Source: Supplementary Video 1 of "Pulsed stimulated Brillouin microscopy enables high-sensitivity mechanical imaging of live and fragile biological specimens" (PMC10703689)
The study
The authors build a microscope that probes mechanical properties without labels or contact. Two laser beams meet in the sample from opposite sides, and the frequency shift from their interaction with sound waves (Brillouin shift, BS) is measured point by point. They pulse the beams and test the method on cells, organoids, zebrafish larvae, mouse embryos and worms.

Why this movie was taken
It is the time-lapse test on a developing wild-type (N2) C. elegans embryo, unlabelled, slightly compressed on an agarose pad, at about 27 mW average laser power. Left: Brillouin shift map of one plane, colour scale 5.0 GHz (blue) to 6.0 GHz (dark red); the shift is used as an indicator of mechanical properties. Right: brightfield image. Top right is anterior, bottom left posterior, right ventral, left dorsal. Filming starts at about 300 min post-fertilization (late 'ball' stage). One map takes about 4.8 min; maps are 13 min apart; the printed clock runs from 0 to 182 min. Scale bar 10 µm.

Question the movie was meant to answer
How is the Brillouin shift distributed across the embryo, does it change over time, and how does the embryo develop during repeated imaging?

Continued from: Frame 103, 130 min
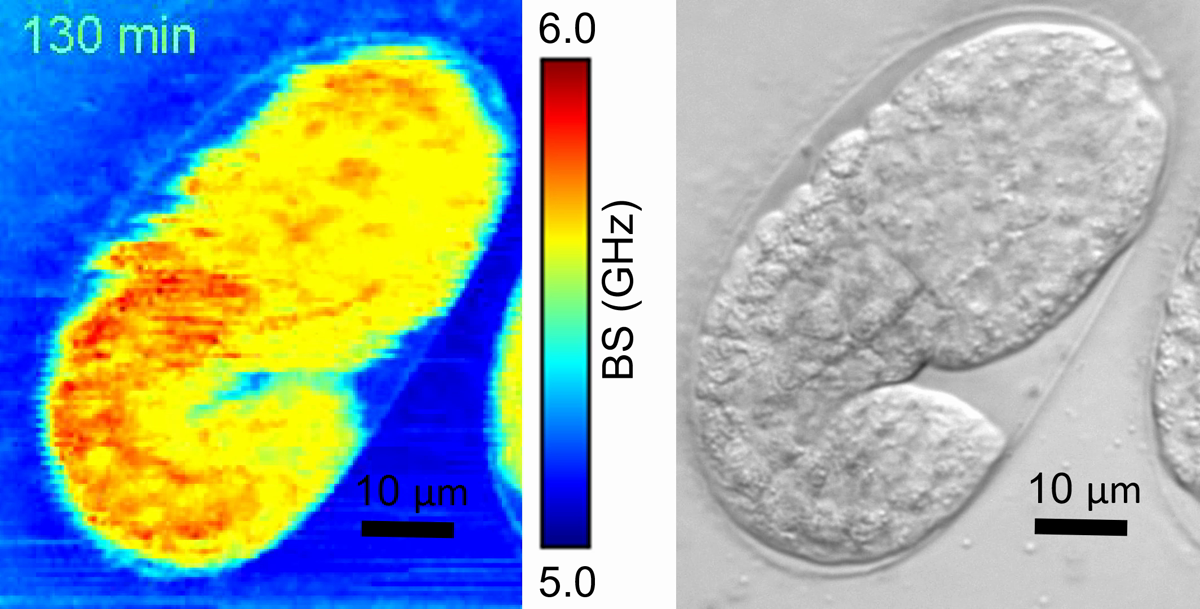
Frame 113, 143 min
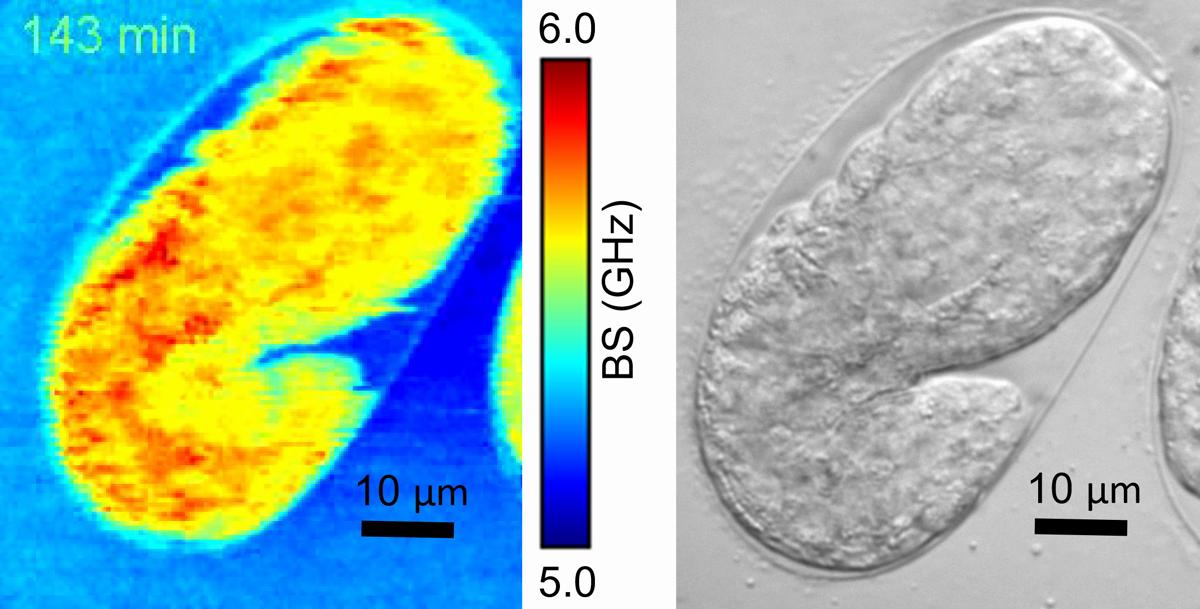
The embryo has swung back rather than clearly lengthened. Its tail tip has moved about 5 µm toward the head along the ventral shell, which only returns it to where it stood at 91 min, and it has changed from a point into a narrow, blunt finger. The bulge on the trunk side of the fold has smoothed into one even ventral contour. Brightfield texture in head, trunk and tail again resembles that of 117 min, with the bulging dorsal cell and deeper crease back in view, so the pointed tail at 130 min was mostly an out-and-back roll, tilt or focus change. The net result is no measurable elongation in about 50 min.

The oblique boundary from 130 min has gone with that section. A boundary beneath the ventral surface, faint at 117 min, is clearer now, perhaps between the pharynx and the outer body wall.

The fold is clearer in the shift map, but jagged edges remain at the head and tail. Twitching is still possible, not proven.

High shift stays in the outer bend, but patchily, and the dorsal head line has returned, supporting a layer that drifts through the plane. The medium outside the shell reads higher while the fluid inside stays low, so a uniform offset cannot explain that rise.

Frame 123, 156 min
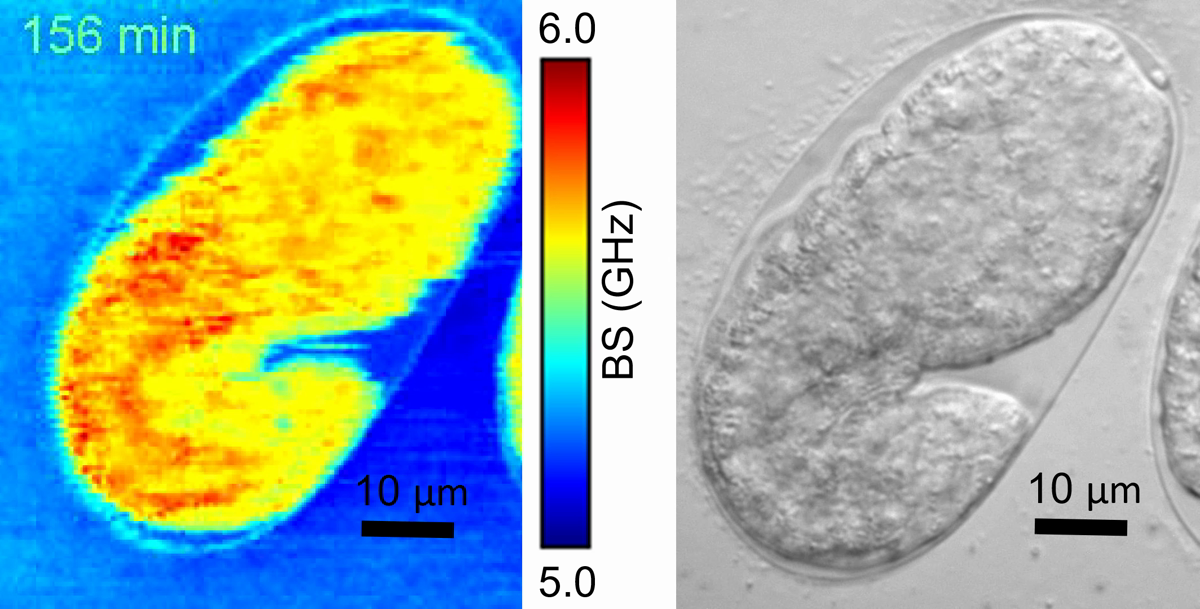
The embryo is not lengthening, and its body has probably rolled or tilted again. Its tail has gone from a narrow finger to a wedge tapering against the ventral shell, so the fold's mouth has widened, but the tip is within about 1 µm of its place at 143 min. Internal texture in brightfield has changed throughout, as it did at 130 min, so a new section accounts for much of the altered shape. In other work at 23 °C, wild-type embryos stay about 20 min at 1.5-fold before reaching twofold (PMC12608371), whereas this one has held this length for about 65 min. That is a lag in the phase driven mainly by epidermal actomyosin; temperature, compression or light dose could each explain it.

The dorsal crease looks shallower, and fine, regularly spaced ridges, already present in a short patch at 143 min, now line more of the dorsal trunk. These may be epidermis folding as circumferential actin bundles shorten, though nothing here labels actin.

The map shows the fold as doubled streaks where brightfield shows one clear cleft; twitching during the scan could do this, as could jitter. High shift forms a more continuous C along the outer bend, while the dorsal head line has weakened again. Two small low-shift spots in the tail remain unidentified.

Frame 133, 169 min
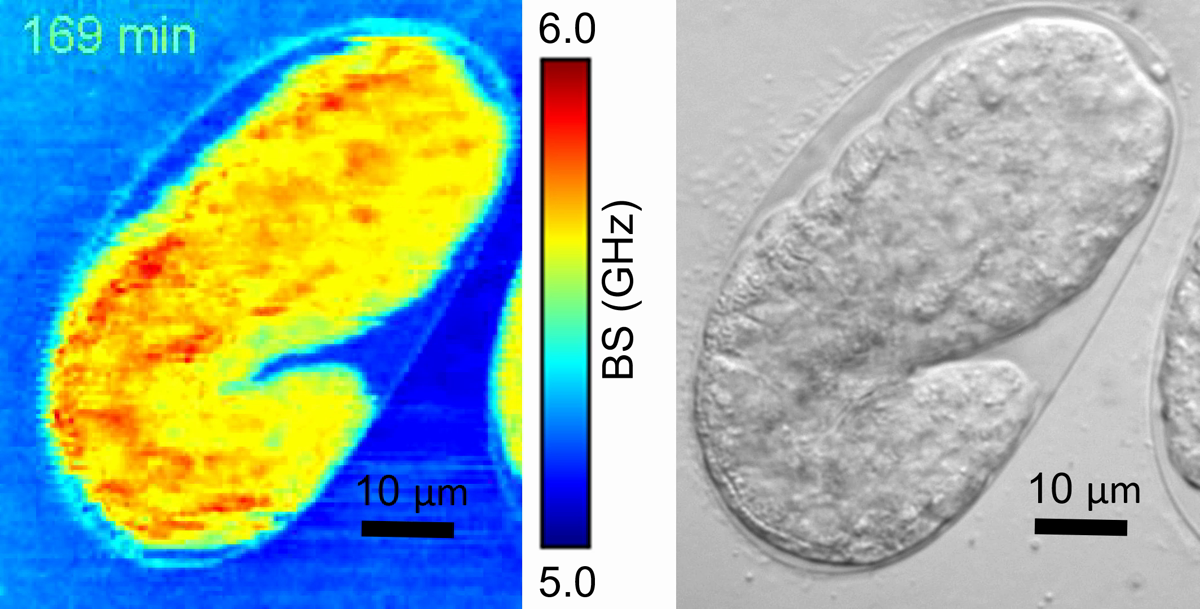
The embryo has returned to the posture it held at 143 min, with little if any gain in length. Its internal texture again resembles that of 143 min, so the wedge-shaped tail at 156 min was mainly a temporary roll, tilt or focus change. The tail is blunt once more, its tip about 2 µm forward of 156 min and only slightly beyond 143 min. The ventral trunk surface runs nearly straight into the fold, but trunk width is close to that at 143 min, so the straighter contour does not show that the body has slimmed. The fine ridges along the dorsal trunk persist, which favours real folding of the surface over a fleeting focus effect.

The fold is again a single slit in the map, and the ventral outline is smoother, so any movement was probably intermittent. A lower-shift strip borders its trunk side, perhaps because thin tissue and fluid share the measured volume there. The dorsal head line has returned, and one of the tail's low-shift spots remains, fainter.

High shift persists in the outer bend, in patchy bands. The embryo remains well short of twofold at about 469 min, almost 80 min after reaching this length, strengthening the case for a lag, whose cause this movie cannot identify.

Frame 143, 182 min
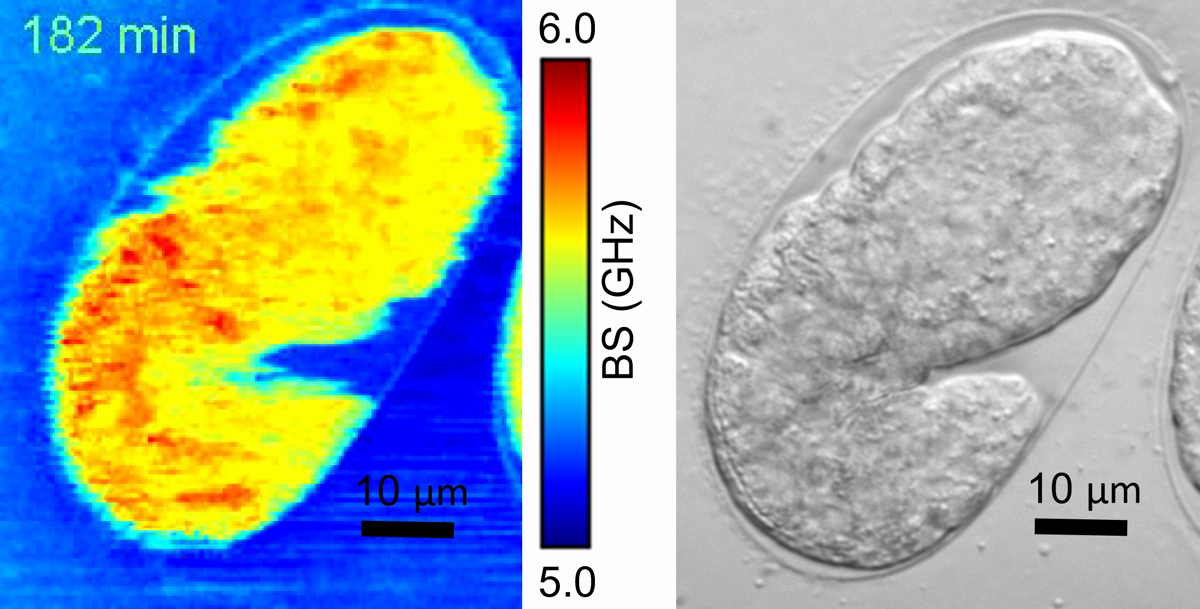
The embryo is probably twitching inside its shell rather than lengthening. In the map, its ventral trunk, fold and dorsal crease are strongly jagged, and the tail looks pointed, whereas brightfield shows smooth surfaces and a blunt tail. The eggshell and the neighbouring embryo's edge stay comparatively smooth in the same map, which argues against simple scan jitter: the body itself probably moved between scan lines. Early body-wall muscle contraction is the likely cause. The brightfield section still resembles those at 143 and 169 min, most strikingly in the tail, so the body springs back to nearly the same posture after any jerks.

The tail has not advanced, so the embryo remains well short of twofold at about 482 min. In other work, muscle activity is needed only for elongation beyond twofold (PMC13072950), so the stall lies in the earlier, mainly epidermal phase even though muscle has probably begun to work. Without an unmapped control its cause stays open.

High shift still fills the outer bend, while the head is more uniform and its dorsal line has shrunk to patches. Across the movie, this posterior-to-head difference is the most durable mechanical pattern, but it has narrowed from about 0.10 GHz at the start to about 0.06 GHz, unevenly. Gut granules are a plausible but untested source.

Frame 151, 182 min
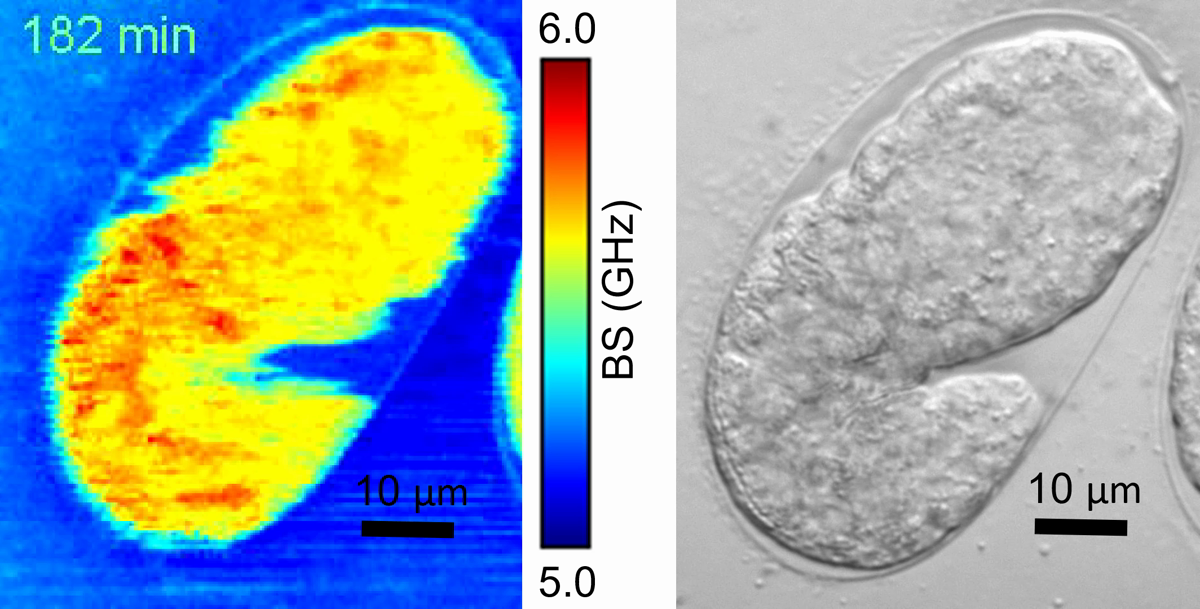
The embryo shows no new change: the clock stays at 182 min, and both the map and the brightfield view repeat the same final measurement. Its stillness therefore says nothing about whether twitching or elongation has stopped, and the identical jagged outline is not a second observation of movement.

The record ends with a folded embryo short of twofold, its outer, posterior bend still higher in Brillouin shift than its head. It went from ball to folded body under repeated mapping, so imaging did not block morphogenesis. Normal timing, later elongation and hatching remain untested here, as does whether the regional difference comes from stiffness, density or gut granules.

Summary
A *C. elegans* embryo turns from a ball of cells into a worm as epidermis encloses it and, from other work, actomyosin squeezes its circumference. The eggshell limits straight lengthening, so the body folds. Here a compact embryo with a shallow ventral notch (0 min) formed a cleft by 13 min and reached comma shape by 39–52 min; a fissure at the head's ventral-anterior edge at 39 min was gone by 52 min, consistent with completed enclosure. Its tail then curled ventrally and reached about 1.5-fold by 91 min, its tip a little under halfway along the shell. Net elongation then stopped: the tip slipped back about 6 µm at 104 min, swung forward and back, and at 143–182 min lay within about 1 µm of its 91-min place. The sections at 130 and 156 min differed and the earlier view then returned, so these shape changes were mostly rolling, tilt or focus. Stepped or jagged body outlines from 104–130 min, strongest at 182 min, suggest muscle twitching. Cells stood above the surrounding fluid in Brillouin shift throughout, and the posterior interior, later the outer bend, stayed higher than the head.

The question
The movie answers this partly. The spatial distribution is clear: fluid is lowest, the head intermediate and fairly uniform, and the posterior or outer-bend tissue highest (0, 52, 104 and 182 min). Over time, this zone changed from separate bands at 0 min to a C-shaped region at 104 min and patches at 143 and 182 min. Its excess over the head fell unevenly, from about 0.10 GHz at 0 min to 0.04–0.06 GHz at 143–182 min, with a rebound to 0.09 GHz at 104 min. Bending, changes of plane, movement and a drifting reading of the medium prevent a firm claim that any tissue's mechanics changed. The embryo kept developing from ball to folded body, so mapping did not stop morphogenesis up to about 91 min; the later stall means full tolerance is not shown. Without an unmapped control or hatching, normal timing is untested.

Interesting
1. The embryo's persistent posterior high-shift zone may be gut, whose cytoplasm is rich in yolk and granules. The regional difference is well supported; the identity is only plausible. A gut reporter imaged in the same plane, granule-deficient *glo-1* mutants and refractive-index measurements would separate gut contents from stiffness.

2. The embryo's jagged outline at 182 min, beside a comparatively smooth eggshell and neighbour, probably records body-wall muscle twitching. I am moderately sure. Fast brightfield filming during mapping, and mapping mutants with paralysed muscle, would test it; the jaggedness should disappear without contraction.

3. The embryo gained almost no length from 91 to 182 min, although wild-type embryos at 23 °C pass from 1.5-fold toward twofold in about 20 min (PMC12608371). This stall comes before the stage that needs muscle (PMC13072950), so epidermal squeezing is the process to suspect. Cool temperature, compression or light dose could slow it. I am fairly sure of the lag, not its cause. Mapped and unmapped siblings on the same pad, at controlled temperature and varied compression and laser power, followed to hatching, would distinguish these.

